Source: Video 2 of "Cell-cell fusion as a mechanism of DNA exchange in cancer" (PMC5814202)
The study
The authors use a Cre-loxP system to ask whether, and how, molecular information passes from cancer cells to non-cancer cells. Mouse B16.F10 melanoma cells expressing GFP and Cre are grown with mouse embryonic fibroblasts (MEF) carrying a loxP-STOP-loxP-tdTomato reporter, which makes red tdTomato only after Cre has acted.

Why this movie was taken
It is one of several live confocal recordings of direct co-culture, made so that the origin of any red cell could be traced. B16-GFP-Cre cells were added to adherent MEF pre-labelled with CellTracker Blue. Green is GFP (made by the B16 cells), blue is CellTracker Blue (loaded into the MEF), red is tdTomato. No drug treatment; single merged view. Recording covers 2 to 18 hours of co-culture, with images every 3-4 min; no clock is visible in the supplied frames. Scale bar 50 µm.

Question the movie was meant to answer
Does the red reporter switch on during co-culture, when and in which cells, and what do those cells and their neighbours do beforehand?

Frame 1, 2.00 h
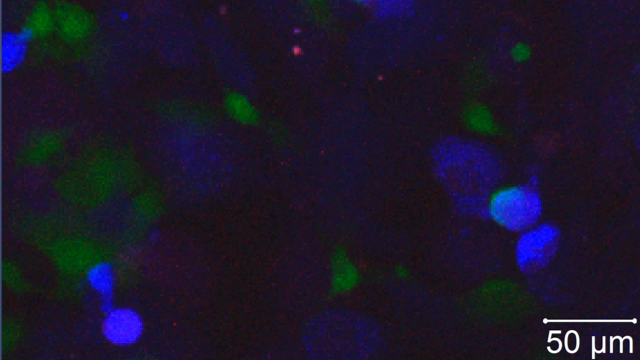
Two cell populations share this dish. The B16 melanoma cells make GFP and Cre recombinase, while the fibroblasts carry a silent tdTomato gene, blocked by a STOP cassette between two loxP sites. Only a fibroblast genome can make tdTomato, and only after Cre protein, or Cre made from transferred mRNA or DNA, has cut out the STOP in its nucleus. Transcription, translation and fluorophore maturation must follow, so the signal should lag transfer by hours. Vesicles, intercellular bridges, engulfment or cell fusion could each deliver Cre; fusion should also mix GFP and CellTracker in one cytoplasm.

At 2 h the reporter appears off: no cell body is filled with tdTomato, and the few tiny specks are more likely debris or autofluorescence than expression. Melanoma cells have settled among the fibroblasts, some compact or tapered, others clustered and dim, probably partly out of focus. Many fibroblasts are spread thin, with faint CellTracker, whereas a few are rounded and bright because their dye is packed into a thick body; they may be dividing, loosely attached or dying. One rounded fibroblast carries GFP along one side. That could be a melanoma cell pressed against or over it, or early content mixing, and a single merged view cannot decide.

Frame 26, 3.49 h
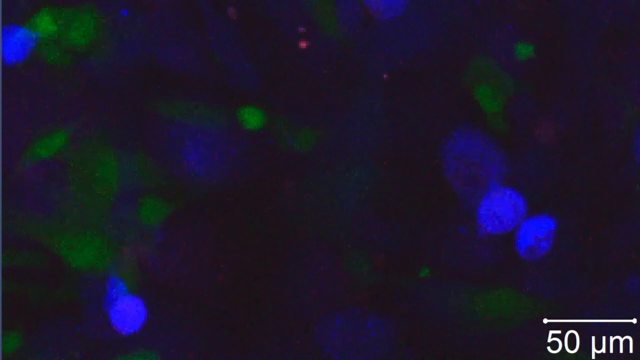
A melanoma cell most likely fuses with a flat fibroblast in the open area between the melanoma group and the paired rounded fibroblasts. At 2.24 h a star-shaped melanoma cell reaching a process toward it is still bright, and the fibroblast carries CellTracker without GFP. By 2.36 h, two imaging intervals later, the melanoma cell has lost about two-thirds of its GFP and shrunk to a small, dim body, while GFP has appeared across the fibroblast, where it persists to 3.49 h. Cytoplasm draining through a fusion pore would do this. Neighbouring cells keep their brightness, so a focus change is unlikely, but no membrane or nucleus is seen and a wide bridge remains possible. In other cultures, melanoma cells fuse spontaneously with fibroblasts (PMC4926360).

The reporter still looks off, as expected so soon after any Cre delivery.

The GFP on the rounded fibroblast also disappears, between 2.24 and 2.48 h, but none spreads into that cell or its large, spread neighbour. This weakens my earlier content-mixing possibility there; a melanoma cell lying over it probably detached or lysed. The rounded fibroblast shifts roughly 10 µm onto its spread neighbour, and the link between two dye-filled bodies near the melanoma cluster shortens.

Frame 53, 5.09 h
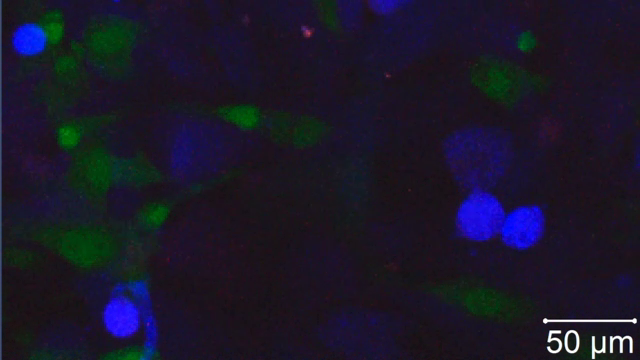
The flat fibroblast keeps the GFP it gained from the melanoma cell, now stably beside its own CellTracker, so the transfer was lasting. The small remnant of its melanoma partner is drawn out and fades away by about 4.6 h. No cell fills with tdTomato at 5.09 h, and a faint reddish patch beside the large fibroblast does not brighten, which fits a reporter that still needs time for excision and synthesis.

Elsewhere the co-culture is still in its attachment phase. Several melanoma cells polarize, probably by actin-driven protrusion: one goes from compact to tapered, and by 4.86-5.09 h another extends a long, thin process among the fibroblasts. A third instead rounds up around 4.5 h. These processes increase contact area, but none visibly delivers GFP into a further cell.

The two bright, rounded fibroblasts close the gap between them, while the first keeps only a narrow contact with its spread neighbour. Staying round for hours without cleaving makes mitosis less likely than weak adhesion or poor health. At the melanoma cluster, the dye-filled strand lengthens past the round body from about 4.5 h, favouring two cells over one, although a branched cell remains possible.

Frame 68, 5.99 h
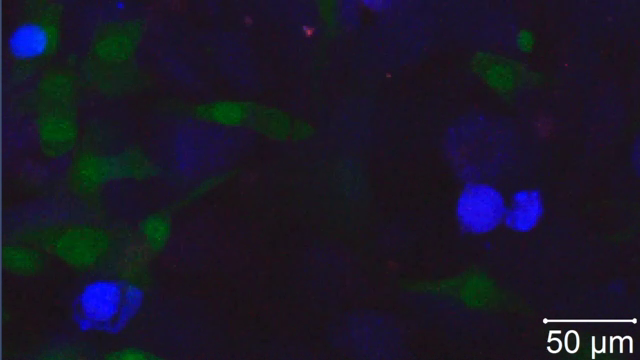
The dye-loaded fibroblast strand beside the melanoma cluster folds around its round neighbour. Its lower extension draws up from about 5.4 h, and by 5.99 h CellTracker-filled cytoplasm nearly rings the round body. Contraction followed by wrapping, perhaps early engulfment of a dying cell, would fit two cells; one vacuolated cell pulling in its arm remains possible. Both partners carry CellTracker, so this is not evidence of melanoma-to-fibroblast transfer.

The smaller of the two paired, rounded fibroblasts turns lobed and uneven at 5.39 h and stays so, while its partner remains smooth. Blebbing or fragmentation, probably apoptosis, strengthens the poor-health reading for that cell.

Melanoma cells keep spreading and remodelling: a bright round one flattens and elongates by 5.57 h, and another develops a tapered process. The reporter still looks off. A faint reddish haze between the melanoma cell with the long process and the wrapped fibroblast does not clearly brighten, so autofluorescence or overlap is as likely as early tdTomato.

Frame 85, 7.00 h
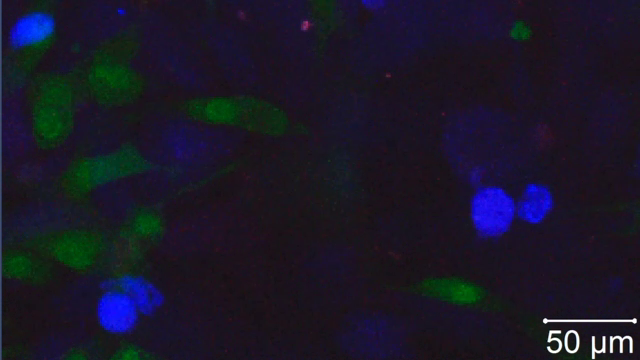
The fibroblast wrap around the round body is undone. Its encircling arms draw back from 6.34 to 6.64 h, and by 7.00 h the CellTracker-filled strand is a lobed cap on the side facing the melanoma cells. This weakens my early-engulfment reading: two separately moving, contractile cells in transient contact fit better.

The paired rounded fibroblasts separate by 6.82-7.00 h, so their contact was weak. A small dye-bright piece remains on the spread neighbour, perhaps a retraction remnant.

One melanoma cell vanishes between 5.99 and 6.16 h, too fast for ordinary crawling; detachment or focal drift is likelier. Another draws in its long tail and becomes a compact spindle from about 6.5 h.

In the melanoma group, one cell's broad extension shows both GFP and CellTracker. Overlap with a fibroblast beneath is the simplest reading, though content mixing is possible. The reporter still looks off, and the reddish haze has not brightened.

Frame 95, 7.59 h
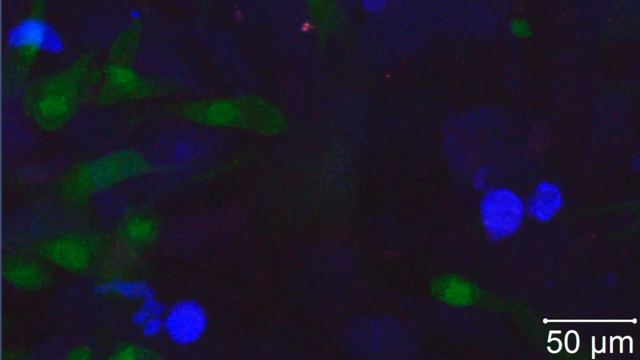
The round, dye-loaded fibroblast breaks from its side-by-side contact with the lobed strand and swings around the strand's free end. It ends about 36 µm away, having moved mostly between 7.12 and 7.29 h, too fast for ordinary fibroblast crawling, so a weakly attached cell was probably pulled, pushed or rolled. The strand stays near the melanoma cells at its other end and unfolds into a chain of CellTracker-filled lobes. This further supports two cells; the lobes suggest blebbing or fragmentation.

In the upper melanoma group, two rounded cells become angular and send out processes from about 7.29 h, renewed polarization. The isolated spindle draws in one tip and rounds its body but keeps a tail. The corner fibroblast extends a dye-only lobe while GFP stays where a melanoma cell crosses it, favouring overlap.

The double-labelled extension keeps a sharp border with its GFP-only neighbour. Because both labels follow one changing outline, a separate double-labelled cell now deserves equal weight with overlap. The flat fibroblast that took up GFP is brighter in GFP than it was at 5 h, either because melanoma genes or transcripts keep working in it or because its cytoplasm has gathered. Its reporter still looks off.

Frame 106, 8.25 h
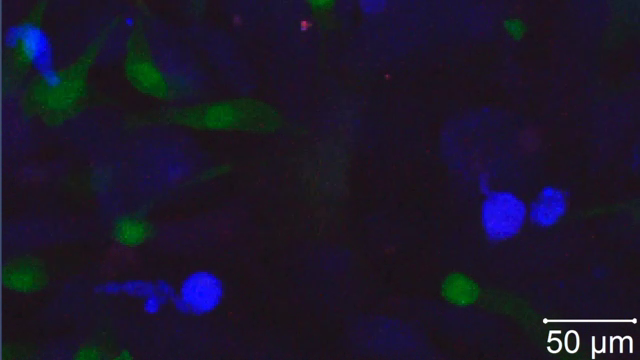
The reporter begins to switch on. In the flat fibroblast that gained melanoma GFP, red signal leaves its earlier steady level soon after about 7.6 h and stands just clear of the surroundings by 8.25 h. It is still very weak, but it comes in the one cell seen to take up melanoma content and 5-6 h after that event, a plausible delay for excision, synthesis and maturation.

Some cells in the melanoma group are probably losing adhesion and leaving the focal plane, or lysing. One rounds up by 7.95 h, dims at 8.01 h and is gone by 8.13 h. The double-labelled extension and its GFP-only neighbour fade from 8.13 h, leaving a faint patch by 8.25 h. Nearby cells stay bright, so whole-field focus drift is unlikely, and no neighbour gains GFP, unlike at the earlier transfer.

The lobed fibroblast strand regains contact with its round neighbour and straightens as that body shifts almost 20 µm. They may be pulling on each other, or remain tethered. The corner fibroblast extends its dye-filled lobe onto a melanoma cell without clear transfer. The reddish haze stands out slightly as nearby GFP fades, without clearly brightening.

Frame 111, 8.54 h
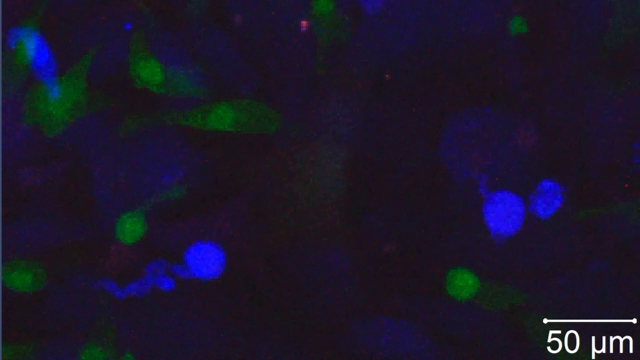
The flat, GFP-bearing fibroblast keeps building up weak tdTomato. Its red signal continues to climb through 8.54 h and spreads across the broad body, with an edge against the darker area beside it, while its faint GFP stays. A steady rise within one outline suits slow synthesis after Cre excision better than flickering focus. The reddish haze near the melanoma group stays unchanged.

Melanoma cells are drawing in old processes while putting out new ones, the turnover expected when migrating cells lose weak adhesions and reorganise their actin cortex. Beside the dye-filled strand, one cell's long, thin tail shortens as its body rounds and sharpens. Near the corner fibroblast, a long melanoma process retracts mainly after 8.42 h. The adjacent melanoma cell spreads a faint, broad lamella across a dye-labelled area, where overlap remains the simplest explanation for both labels.

The round fibroblast moves roughly 17 µm further away while a lobed, CellTracker-filled neck still joins it to the strand, whose far end moves much less. This strengthens the tether reading and gives one cell trailing a fragmenting process more weight again, though two adhering cells remain possible.

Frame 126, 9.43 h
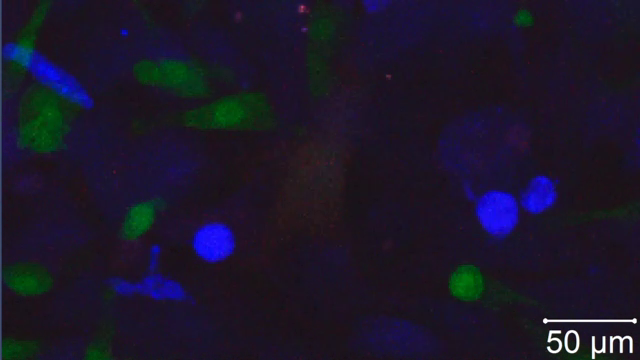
The reporter's activation becomes visible without enhancement. Between the melanoma cells and the paired rounded fibroblasts, the broad, flat fibroblast that received GFP gains tdTomato steadily, roughly doubling its red signal over this interval, so that it is plain by 9.43 h. Continued accumulation within an established outline makes autofluorescence or a focus change unlikely. The faint GFP entered this cell hours before any red, so it is not simply a melanoma cell now lying on top, and early fusion remains the best explanation. The reddish haze beside the small melanoma cell does not brighten.

The neck to the round fibroblast parts between 9.02 and 9.14 h, and its end recoils onto the strand. The round body stays intact, favouring two cells that lost adhesion, although a severed process is possible.

The corner fibroblast slides across a melanoma cell, briefly giving both labels at 8.84 h, then clears it as a dye-filled spindle. The melanoma cell keeps GFP without obvious CellTracker, so this was overlap, not mixing.

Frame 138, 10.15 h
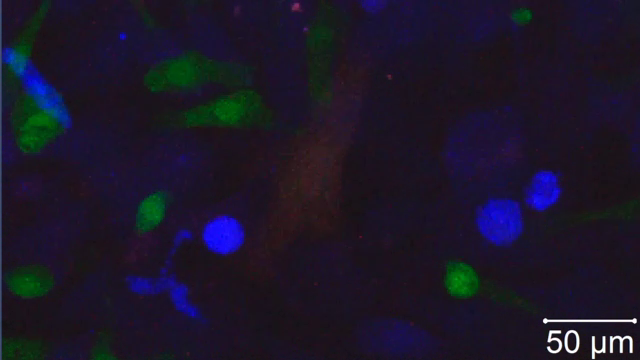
The reporter-positive cell strengthens and now shows itself as one large, spread fibroblast. Between 9.43 and 10.15 h its weak red signal rises gradually and fills a body with a long upper arm and a tapered lower skirt, together over 100 µm long. That steady, outline-filling rise is what tdTomato accumulating after Cre excision should look like. Faint GFP persists in the body, in keeping with the early fusion, which would have supplied GFP and Cre together. A melanoma cell lies against the upper arm, but no transfer is visible there, and it arrives too late to have started the signal.

The larger paired rounded fibroblast dims from about 9.91 h and loses its thin link to the spread neighbour, probably through detachment, a shift in depth or dye leakage. The dye-filled strand becomes three-armed, its beaded free arm extending toward the round fibroblast without touching it.

The corner fibroblast slides back over a melanoma cell; both labels coincide only where they cross, again supporting overlap.

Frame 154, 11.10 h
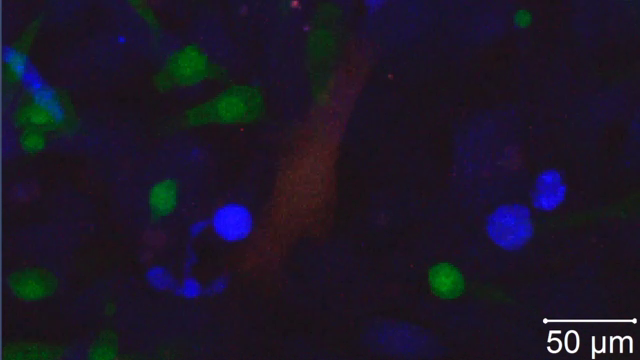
The candidate fibroblast keeps building up tdTomato, so reporter activation is now the best explanation for its signal. Red rises gradually through 11.10 h, filling the same broad body, tapering upper arm and lower skirt, whose edges now stand out more sharply. Faint GFP persists in the central body, so received melanoma content or fusion remains possible, but the melanoma cell against the upper arm keeps its own outline and does not visibly merge.

The dye-filled strand's free arm bends and reaches the round fibroblast by about 10.80 h. Its lower arm then swings round toward the reporter-positive cell while another lobe rounds up. Contractile or blebbing processes could do this, but the renewed contact does not show whether the two bodies were ever one cell.

An elongated melanoma cell retracts its broad side extension and becomes compact by 10.92 h; another shortens its tail while moving about 9 µm. Beside the corner fibroblast, two GFP-filled bodies become distinct, either division or separation of overlapping cells.

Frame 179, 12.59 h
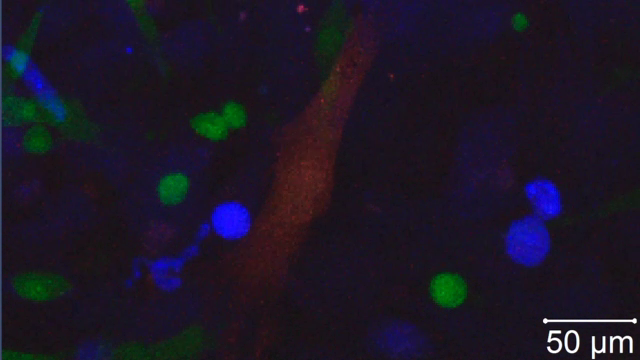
A melanoma cell divides while the reporter-positive fibroblast matures. One melanoma cell draws in its processes, is round by 12.35 h, elongates with a waist at about 12.47 h and by 12.53 h is two equal round bodies joined at a narrow neck, the sequence of anaphase and cleavage. Its upper neighbour behaves differently: it becomes irregular and multi-lobed at about 11.4-11.5 h, resolves into two unequal bodies by 11.58 h, then fades and is gone by about 11.75 h. Blebbing or fragmentation followed by detachment fits that better than mitosis, although division of a weakly attached cell is not excluded.

The fibroblast keeps accumulating tdTomato, now dominating its faint GFP, and its lower end reaches much further, so that it spans roughly 180 µm. Sustained synthesis in a spreading fibroblast fits. The melanoma cell along its upper arm overlaps it but stays distinct, giving no sign of a second fusion.

The lobed dye-filled strand folds its lower arm in and becomes more beaded, consistent with fragmentation; a faint red spot shows at its far tip from about 12 h. The larger rounded fibroblast drifts against its indented partner, renewing contact without visible exchange.

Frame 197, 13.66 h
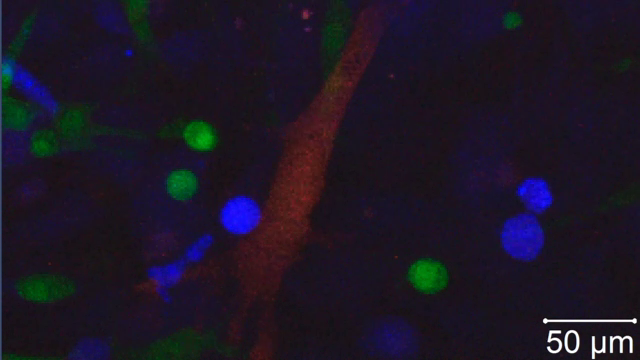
The reporter-positive fibroblast reshapes its edges. Its flank draws in and sharpens, and the lower skirt resolves into two separate legs by 13.48-13.66 h, as expected if contractile cytoplasm retracts between remaining adhesions. TdTomato in the body has nearly levelled off, so the change is now more in shape than in signal. A faint side process becomes visible toward the dye-filled strand, and the red at the strand's far tip brightens from about 13.1 h. The fibroblast is probably reaching under the strand, although activation in the strand itself is not excluded.

The strand's lower arm swings and disappears by 13.12 h, leaving a beaded chain just short of the round fibroblast, which drifts about 6 µm to the reporter cell's edge without visible mixing.

The two melanoma daughters slide over each other and form one rounded outline by 12.94 h. Their combined GFP falls by only about 15% instead of halving, so both are probably still there, stacked in depth. A neighbouring melanoma cell sends a thin process toward them. Another, still round, moves about 14 µm toward the reporter cell.

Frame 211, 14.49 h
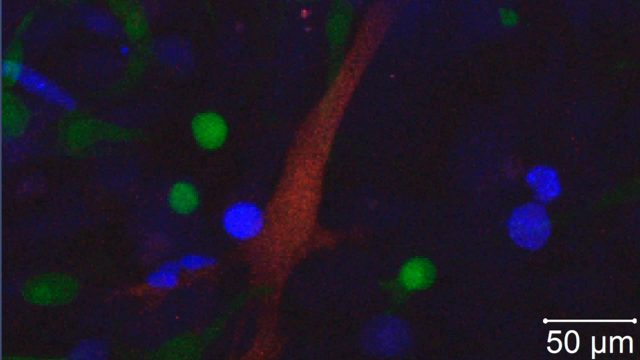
The reporter-positive fibroblast is turning its flat sheet into a more branched cell. Its flank pulls in, the left of its two lower legs merges or retracts by about 14.37 h, and a side arm toward the right-hand melanoma cell thickens from about 13.96 h. Actomyosin contraction between surviving adhesions, with new protrusion elsewhere, would do this. Stronger red partly reflects cytoplasm gathering into a narrower, thicker body, so brightness alone no longer measures tdTomato synthesis.

The beaded, dye-filled strand flattens and loses its small lower piece by 14.37 h, while red extends along its underside as a thin line back to the fibroblast's flank, supporting a reporter-cell process beneath it.

The right-hand round melanoma cell sends out a faint protrusion from 14.07 h, probably beginning to respread. The stacked melanoma daughters become one smooth, round outline as their faint flank disappears. Another melanoma cell extends a thin process to the reporter cell's lower leg by 14.49 h; this contact follows activation, so it cannot have caused it.

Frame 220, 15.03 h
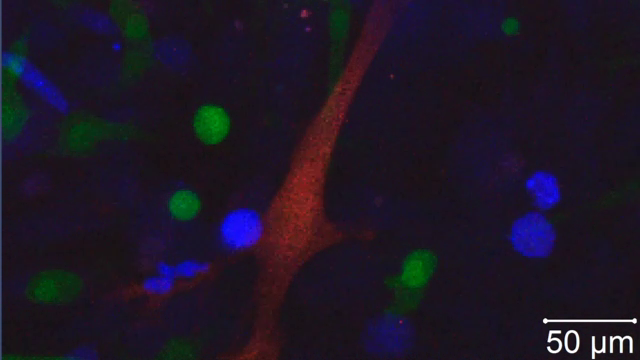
The reporter-positive fibroblast keeps consolidating into a branched cell under tension. The edge between its side arm and lower leg draws into a smooth concave arc, the shape contractile cortex takes when suspended between two adhesions. Its process toward the beaded, dye-filled strand thins but becomes traceable from the body to the red beneath the strand by 14.85-15.03 h. This makes activation in the strand itself less likely. TdTomato is slightly stronger in the narrower body, so continued synthesis and thickening cannot be separated.

The thin melanoma process reaching the lower leg retracts by 14.97 h, leaving no visible GFP there, so that contact was transient. The right-hand melanoma cell elongates and widens its faint protrusion toward the dye-labelled fibroblast below, continuing to respread.

The strand buds another lobe, consistent with fragmentation. Most of the rounded fibroblasts and two rounded melanoma cells shift about 4-5 µm in the same direction while debris stays put, suggesting that loosely attached cells are drifting passively.

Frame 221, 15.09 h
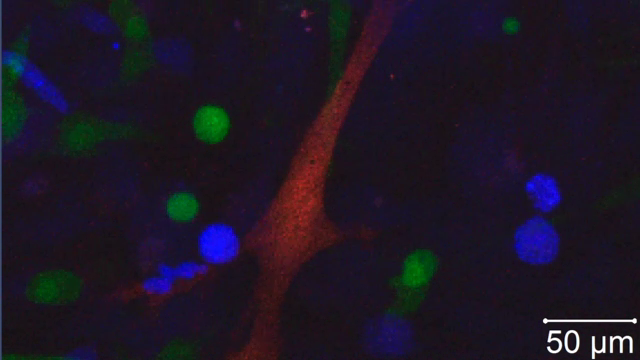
The round fibroblast comes off the reporter-positive cell and ends up close to the tip of the beaded strand. It moves about 15 µm in one interval of roughly 4 min, several times faster than fibroblasts usually crawl, and it stays round without any visible protrusion. Passive displacement after a weak contact gave way is therefore most likely, although a pull from an unseen tether remains possible. The body keeps its bright CellTracker and gains no visible tdTomato, and no dye is left on the reporter cell, so their long apposition produced no detectable exchange.

Its departure exposes a tapered tdTomato-filled flank, probably the base of the process running beneath the strand, which was partly hidden rather than newly grown.

The paired rounded fibroblasts also shift by about 2 and 4 µm and a gap opens between them, fitting loose attachment. The reporter cell otherwise keeps its tense, branched shape, and no second cell visibly activates.

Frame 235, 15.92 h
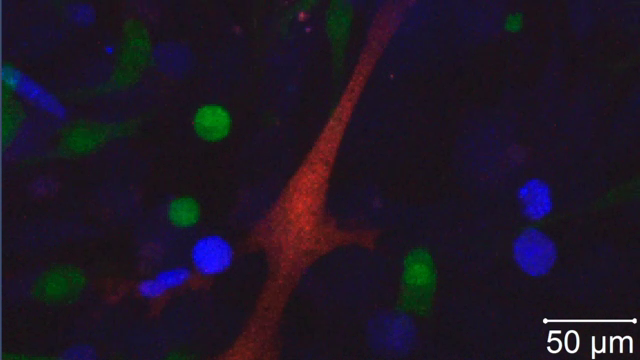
The reporter-positive fibroblast keeps pulling its body together while extending its anchored edges. Its upper arm narrows, the central body brightens, and the side arm toward the right-hand melanoma cell grows into a distinct tdTomato-filled process with a broad tip, consistent with contraction plus new protrusion. Thickening and continued synthesis may both raise the signal.

The round fibroblast touches the strand's tip between 15.20 and 15.62 h, then a narrow gap reopens as the strand shortens. The strand's lobes draw into about two smoother bodies, while tdTomato beneath it shows a branched outline that reaches past the dye-filled lobes. A thin, faint red line still runs from this outline to the reporter cell, passing beneath the round fibroblast. It is therefore best read as that cell's own long process under the strand and not as a second activated cell.

The right-hand melanoma cell lengthens into a straight column, with no visible contact with the side arm. A faint melanoma process reaches toward the gap between the paired fibroblasts, where neither fibroblast visibly activates.

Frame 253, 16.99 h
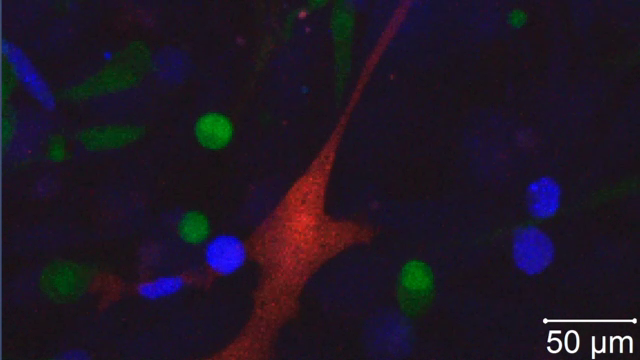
The reporter-positive fibroblast is shifting its mass away from its upper adhesion. Its upper arm thins steadily into a narrow tether while the central body and side-arm base stay broad, as expected if contraction draws cytoplasm from an arm still held at its far end. TdTomato remains strong, but redistribution hides any further synthesis.

A second, much weaker candidate for activation appears. From about 16.3 h a slender streak above the upper round melanoma cell slowly gains both red signal and GFP. A narrow cell that received melanoma content would fit, though autofluorescence or a cell moving into focus could look the same.

The round fibroblast drifts about 7 µm back to the reporter cell's flank by about 16.8 h, and a round melanoma cell comes up beside it. Neither visibly exchanges label. The strand becomes one smooth, dye-filled body; the reporter cell's process runs beneath it and reaches close to a melanoma cell at its far end.

Among the melanoma cells, one becomes club-shaped, while another shows a small, separate GFP-filled body by 16.81 h, perhaps a shed tail or a small neighbour. The right-hand melanoma cell shortens, so its respreading has reversed. The corner fibroblast loses its double-labelled end as it slides away, again indicating overlap.

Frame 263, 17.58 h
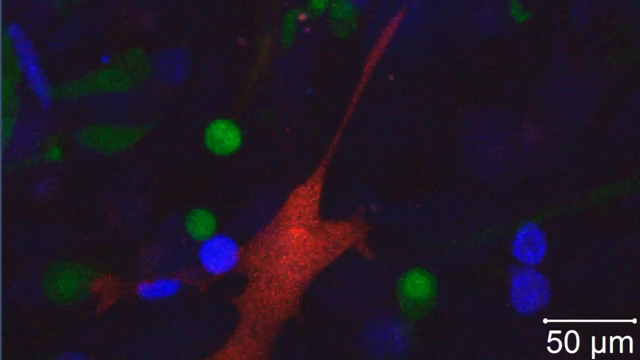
The paired rounded fibroblasts move together about 22-27 µm, mostly after 17.17 h, and press back into contact. The faint melanoma process that lay between them stays in place and now passes the upper fibroblast's far side, so that cell crossed it. A shared direction without visible protrusions suggests weakly attached bodies being carried or pulled. The upper one becomes mottled and the lower bears a small bleb, consistent with poor health; neither visibly gains tdTomato or GFP.

The reporter-positive fibroblast thins the base of its upper arm further and forks its side-arm tip by 17.58 h, so retraction and protrusion continue together. Its process beneath the strand spreads short prongs against a melanoma cell without visible mixing.

The slender second candidate above the upper round melanoma cell keeps gaining red signal and now has a narrow, spindle-like outline with faint GFP. A gradual rise in one outline strengthens the case for early tdTomato, but it is still too dim to be sure.

One melanoma cell pulls in its long tail and rounds by 17.46 h, while a small round one turns lobed from 17.29 h, either blebbing or respreading. The small GFP-filled body now bears a thin process, making my shed-tail reading less secure.

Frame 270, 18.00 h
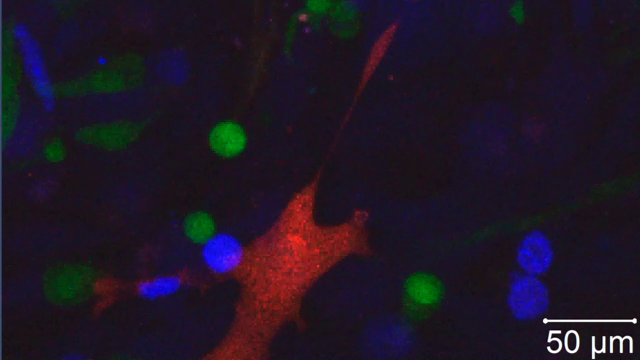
The reporter-positive fibroblast is finishing the withdrawal of its upper arm, much as a cell retracts a trailing process. The arm's middle thins to a thread, while a tdTomato-filled spindle about 40 µm long is left at the far end. The spindle's tip and the body's apex each recede by roughly 8-9 µm, so contraction is probably stretching the tether as its distal adhesion slips. A faint thread still joins them, so separation has not been shown. At the side arm, the forked tip gives way to a small, ring-like tdTomato structure from 17.82 h, probably a bleb, vacuole or ruffle; release is not seen.

The round fibroblast now overlaps the reporter cell's flank slightly, which explains its double-labelled edge. The upper paired fibroblast drifts about 6 µm off the melanoma process, and the small GFP-filled body rounds up.

By 18 h, one cell has clearly activated the reporter, and the process beneath the strand belongs to it. The slender GFP- and red-bearing streak is a possible second, still faint. The clear one is the fibroblast that abruptly gained GFP near 2.3 h as a neighbouring melanoma cell lost it, so the movie supports fusion as the route for Cre, although membrane merger and Cre itself are not seen.

